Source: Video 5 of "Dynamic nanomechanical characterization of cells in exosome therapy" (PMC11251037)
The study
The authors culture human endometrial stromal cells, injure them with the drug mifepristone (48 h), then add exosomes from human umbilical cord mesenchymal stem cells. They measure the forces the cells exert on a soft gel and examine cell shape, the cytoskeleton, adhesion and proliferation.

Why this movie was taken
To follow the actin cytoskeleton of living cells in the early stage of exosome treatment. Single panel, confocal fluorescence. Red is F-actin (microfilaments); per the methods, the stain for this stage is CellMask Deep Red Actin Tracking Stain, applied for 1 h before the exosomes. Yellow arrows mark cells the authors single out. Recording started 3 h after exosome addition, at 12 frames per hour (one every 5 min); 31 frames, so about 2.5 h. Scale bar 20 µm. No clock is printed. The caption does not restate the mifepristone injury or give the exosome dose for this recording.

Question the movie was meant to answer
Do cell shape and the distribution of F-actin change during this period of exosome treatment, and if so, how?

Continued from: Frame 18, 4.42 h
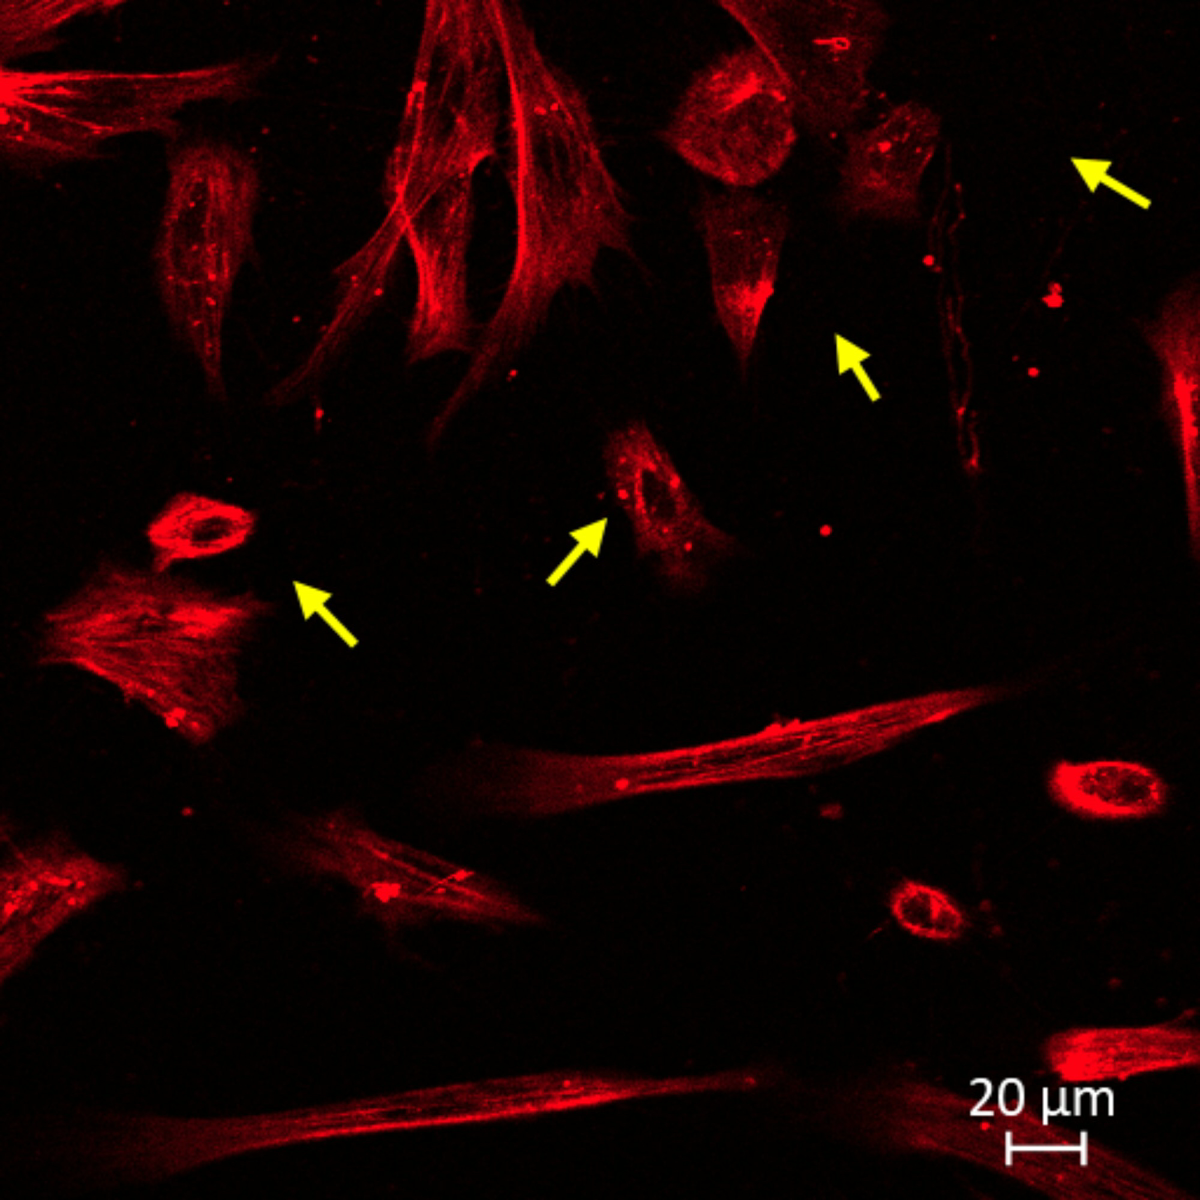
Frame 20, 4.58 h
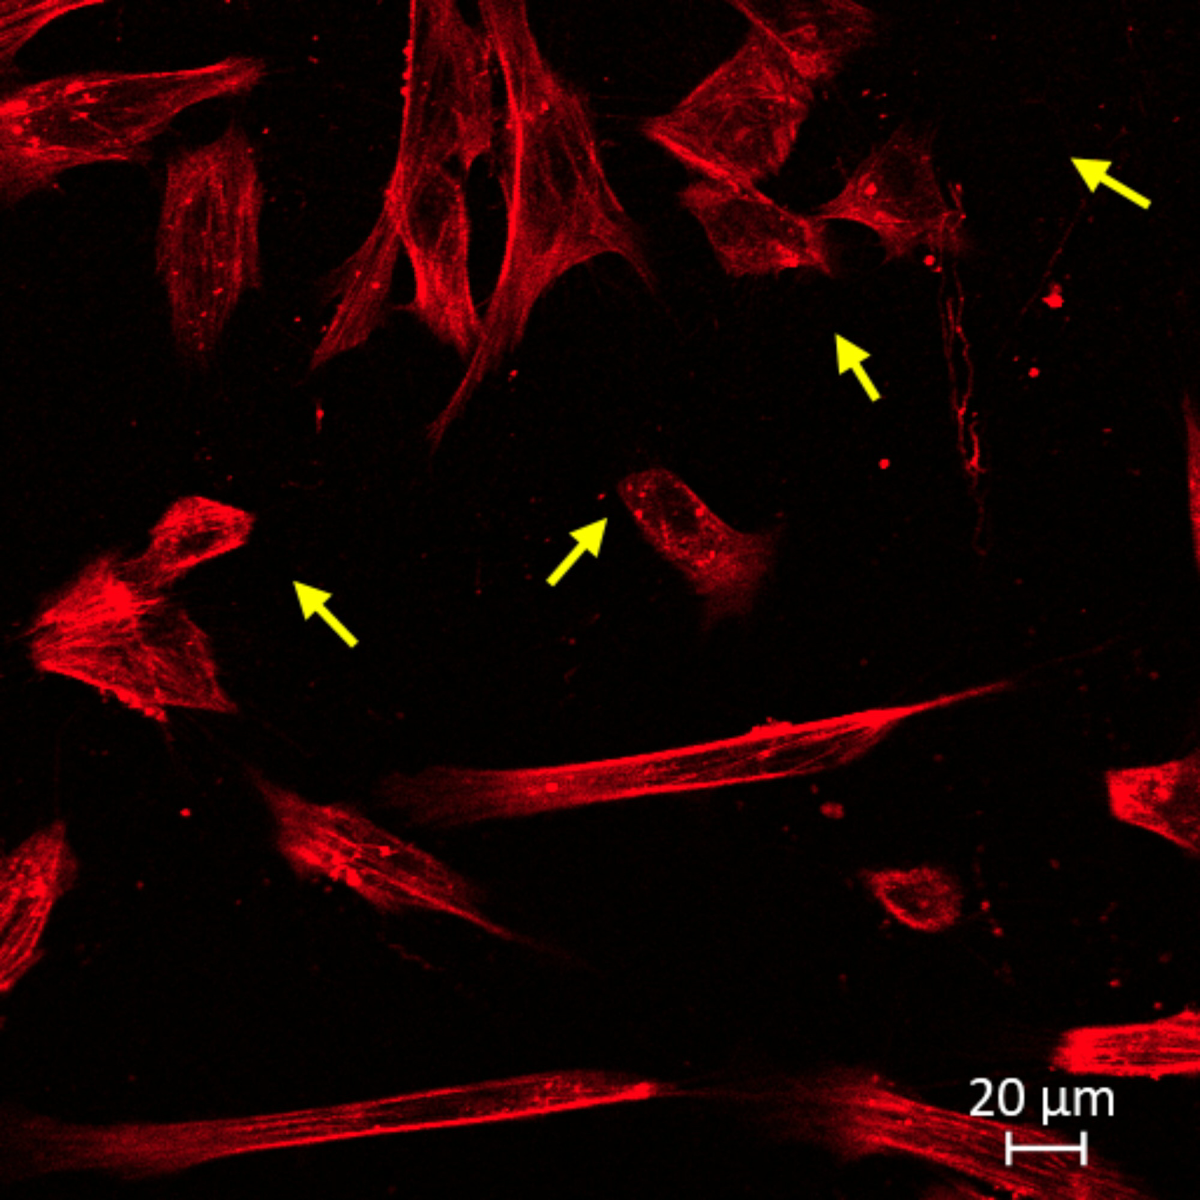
Several rimmed stromal cells are now leaving the compact state, which strengthens the view that it is reversible. The left arrowed cell, a lens for three quarters of an hour, loosens its ring, gains short actin bundles and extends a process that meets the polygonal cell below by 4.50 h; that neighbour gathers F-actin near the contact as its far corner withdraws. The larger oval's ring opens from 4.50 h as the cell moves away, becoming angular with a bright, blunt rear. The smaller oval only begins to loosen.

In the upper group, three cells turn polygonal, with concave edges and marginal bundles, and the two smaller ones become linked by a thin process. Probably new anchors let contractile actin pull between discrete points. The central arrowed cell moves about 14 µm behind its fan, now showing coordinated front and rear movement. Both long spindles taper or withdraw one end gradually, suggesting peeling adhesions rather than the earlier snaps.

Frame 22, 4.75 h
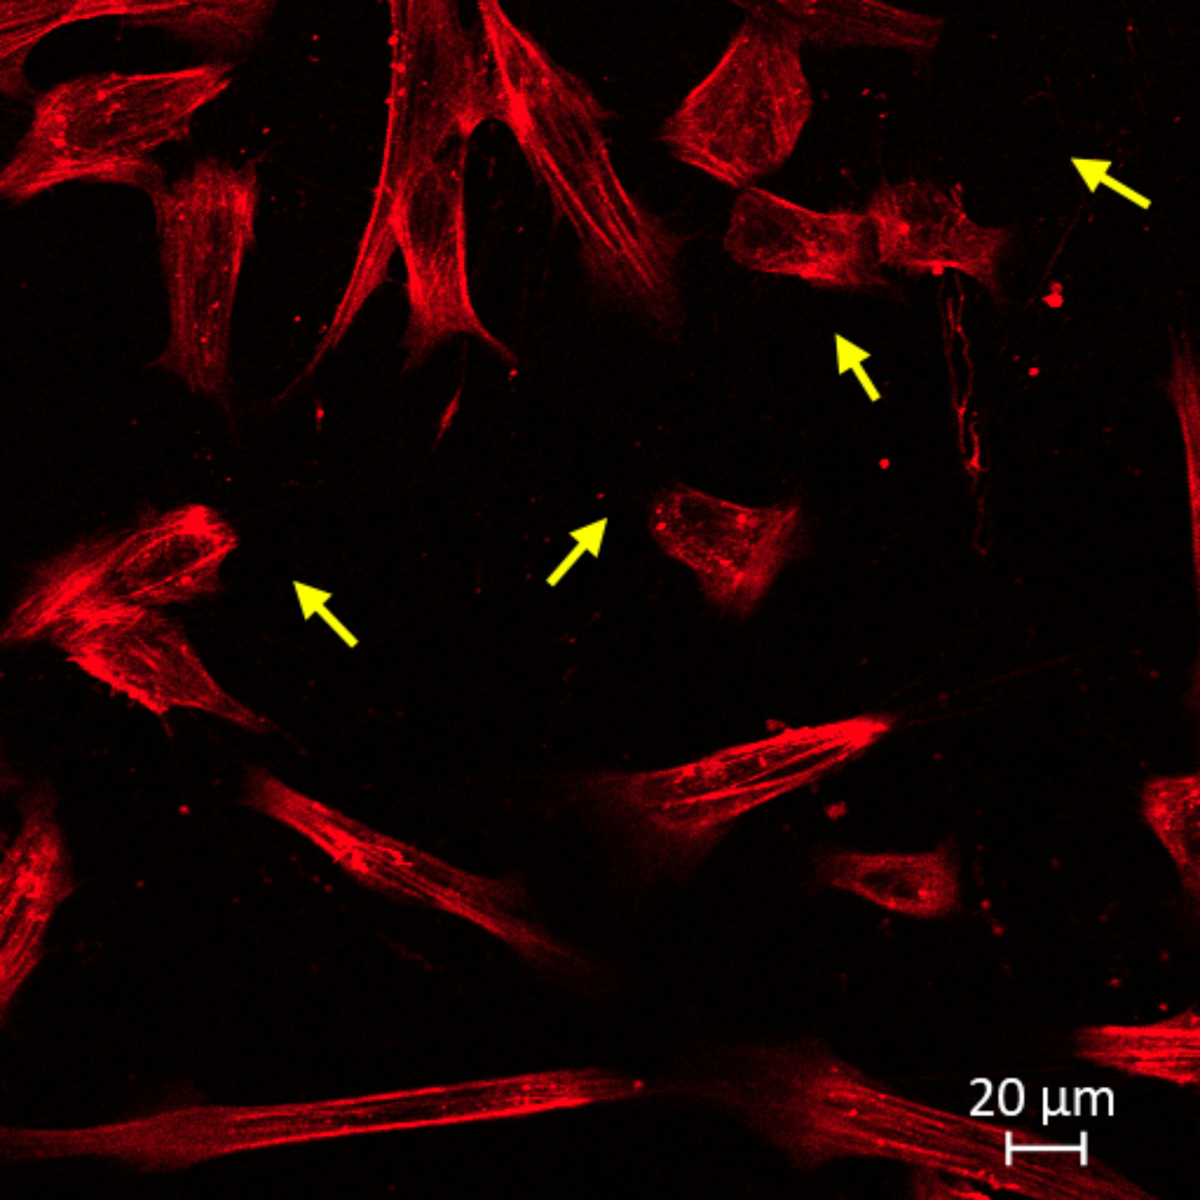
The stromal cells are now settling competition between adhesions, since whichever anchors hold set the axis along which F-actin aligns. The branched spindle at the top shows this. It loses one arm by 4.67 h, leaving a detached F-actin-bearing scrap on the substrate, then fans out along its remaining arm with straighter parallel bundles. Probably that arm tore before its adhesion let go.

The long central spindle fails at its ends in turn. One end recoils about 60 µm by 4.67 h. Then the opposite tail collapses to a bright point, leaving a fine thread, while the first end spreads a dim sheet. This supports retraction fibres as a product of withdrawal.

The left arrowed cell draws its ring out into an elongated loop, with F-actin first massed at its far end and then in thin bundles along its flanks; the longest bundles run beside it in the mass of its neighbour. The small oval opens into an angular shape. The central arrowed cell draws in its rear and turns triangular. Beside the upper group, the bridged pair come to abut. Rimmed cells are therefore still leaving that state, while large spindles keep contracting.

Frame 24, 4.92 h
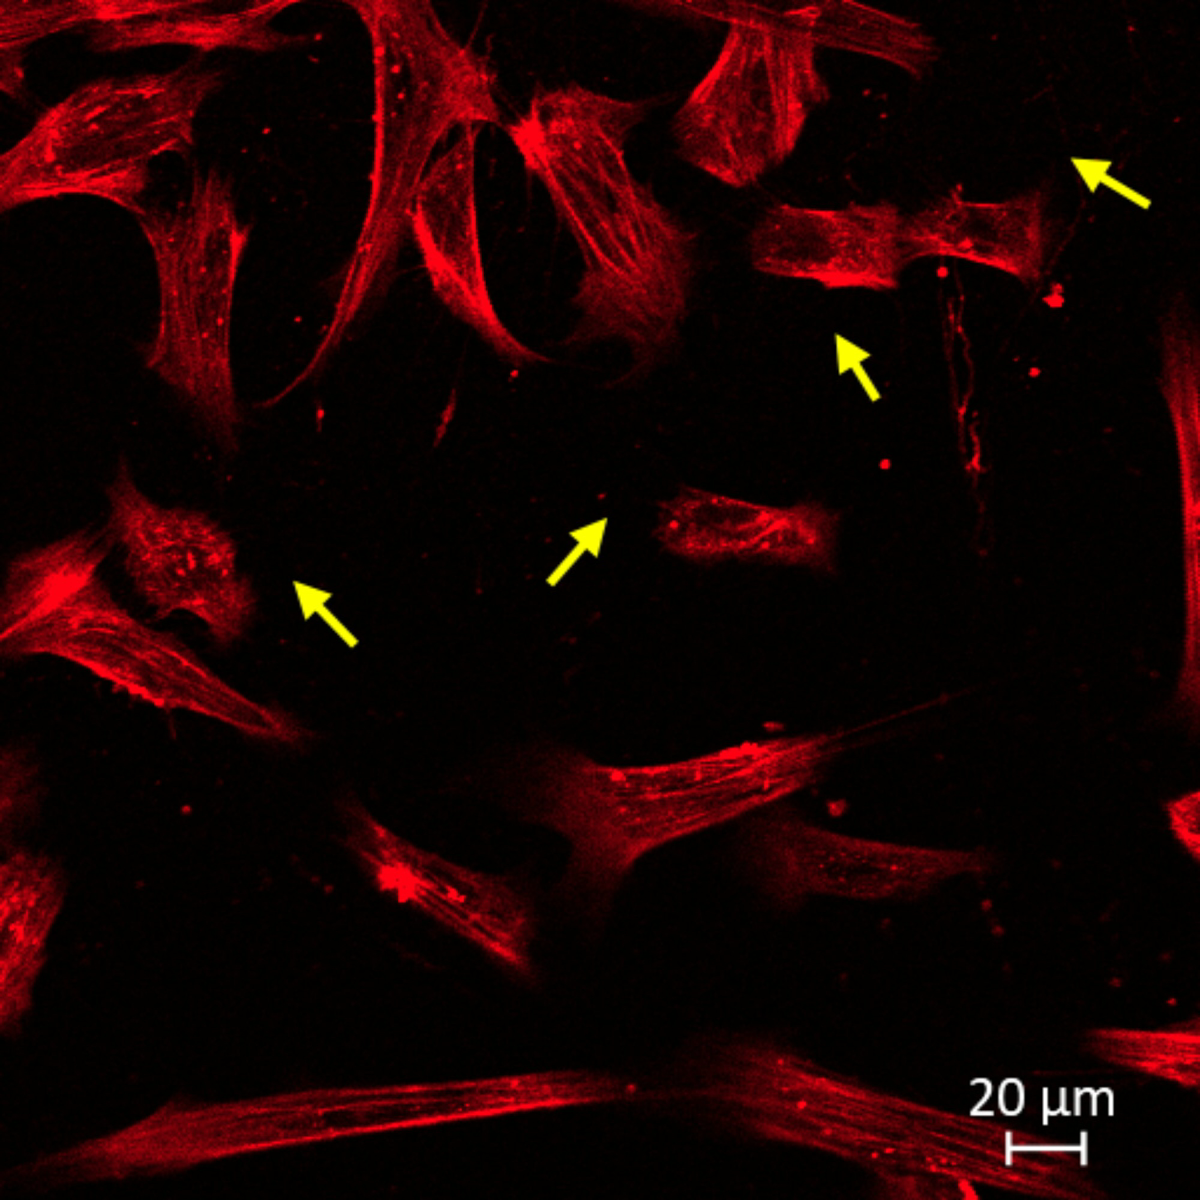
Loss of an anchor is now rapidly turning stromal-cell tension into shortening, while less contracted cells spread. The diagonal spindle below the polygonal cell is about 90 µm long until 4.83 h, then draws in both ends to about 60 µm within five minutes, gathering F-actin into a bright clump. The branched spindle at the top recoils by 4.83 h to a bright focus, then broadens with fanned bundles. Its neighbour loses a lower corner, and F-actin thickens along the edge that still holds.

The small oval completes its escape from the compact state: its rim dissolves by 4.83 h and it becomes a faint 60 µm spindle. The left arrowed cell separates from its neighbours, whose long bundles stay behind, and flattens into a mesh of short filaments and puncta, probably as branched actin replaces a contracted cortex. The central arrowed cell loses its lower corner and becomes oblong, still without stable polarity.

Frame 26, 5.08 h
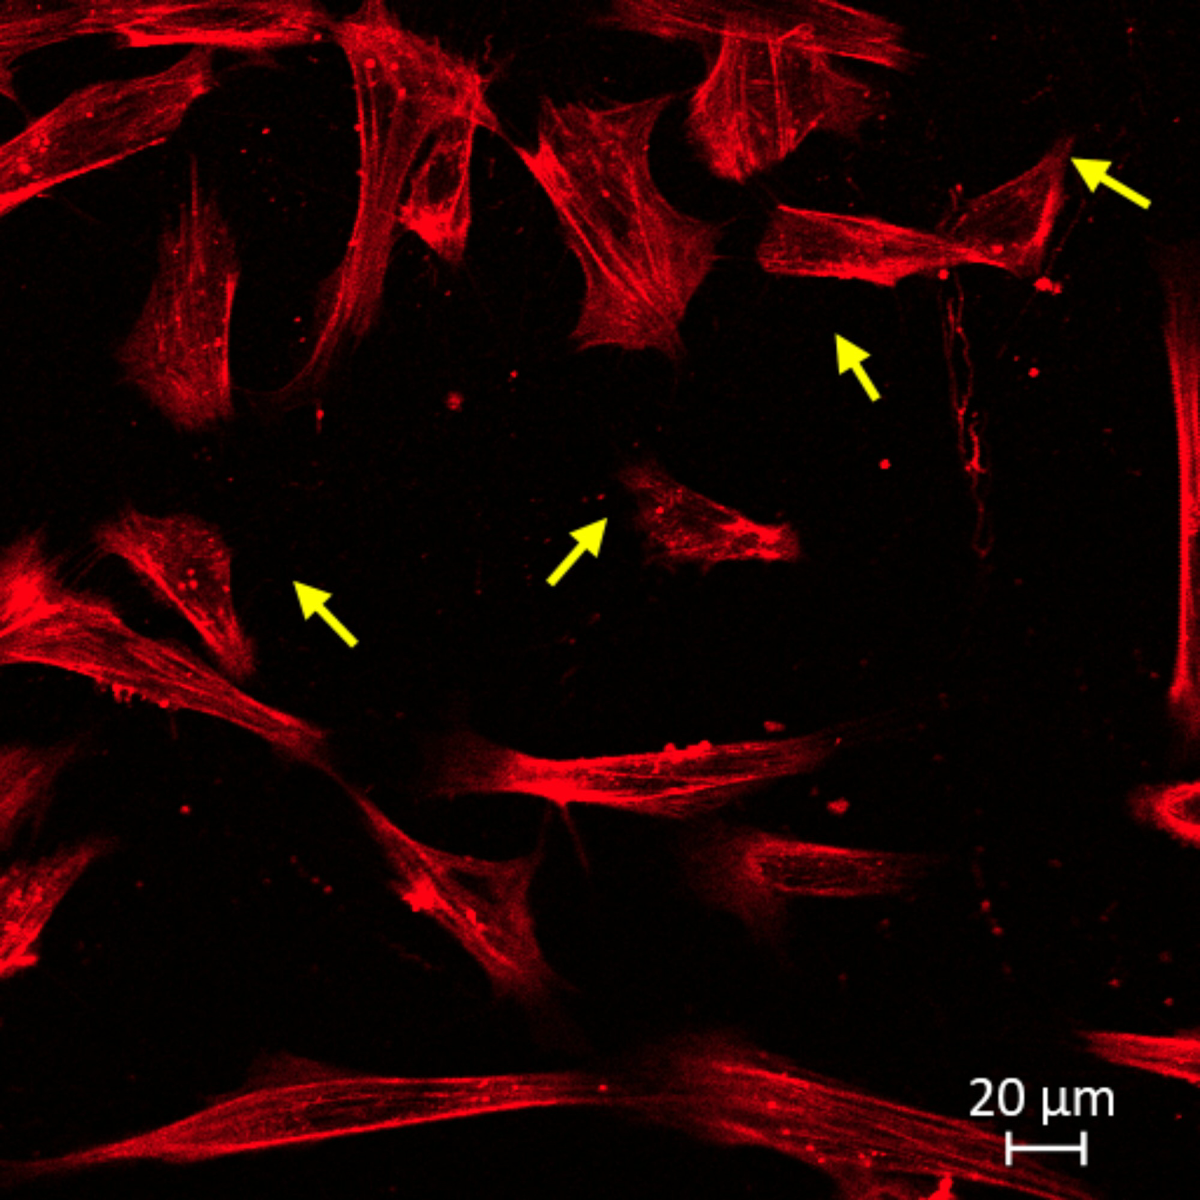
The stromal cells are converting broad, dynamic edges into a few anchored corners joined by tensed F-actin cables. The left arrowed cell shows how fast this is: by 5.00 h its mesh gains an oblique bundle, and by 5.08 h it is a triangle with a strong cable along the side facing its polygonal neighbour. Actomyosin probably aligned filaments between adhesions, so the mesh I described last time was transient. The upper-right arrowed pair thin to a narrow junction, and the outer cell extends a new corner.

Recoil continues elsewhere. The small cell in the upper group loses about 35 µm of tail by 5.00 h and becomes compact, its F-actin concentrated at the withdrawn end. The arm scrap torn off earlier also changes, from a stretched sliver to a round dot by 5.00 h, suggesting that it had stayed anchored at both ends until one let go. The long central spindle collapses one lobe of its front to a thin fibre. The lower diagonal spindle recovers, fanning at one end and extending toward a neighbour at the other. The central arrowed cell advances behind a broad front with a bright rear, regaining polarity.

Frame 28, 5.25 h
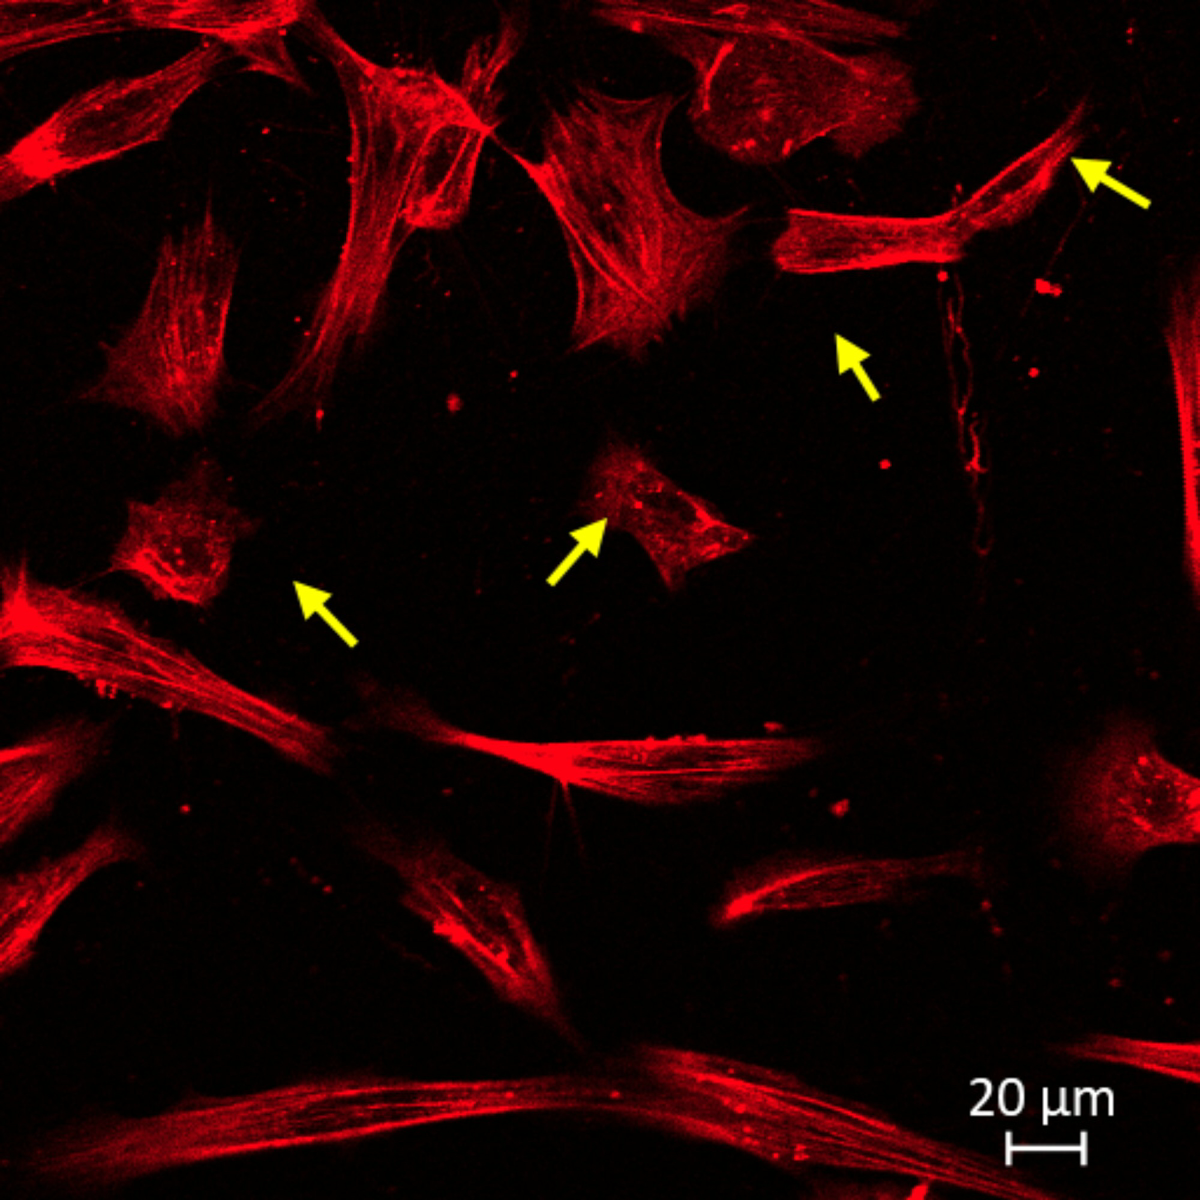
The stromal cells are breaking and remaking anchors faster than their F-actin cables persist, so a cable reports tension only for the moment. The left arrowed cell's triangle proves short-lived: its lower tip withdraws nearly 20 µm, the side cable collapses into a bright curved band at the rear, and a faint, ragged front spreads opposite. The fan-shaped cell at the top keeps its straight bundles until 5.17 h, then exchanges them within five minutes for a punctate mesh and a marginal arc, probably because lost tension let the bundles disassemble, though a focus change could contribute.

The lower diagonal cell breaks contact with its polygonal neighbour by 5.17 h, then loses a corner and narrows. The nearby small spindle's two-lobed front collapses to a bright tip, while the ringed cell at the right border opens into a broad sheet. The central arrowed cell advances, gaining a corner; the upper-right outer cell narrows into line with its partner.

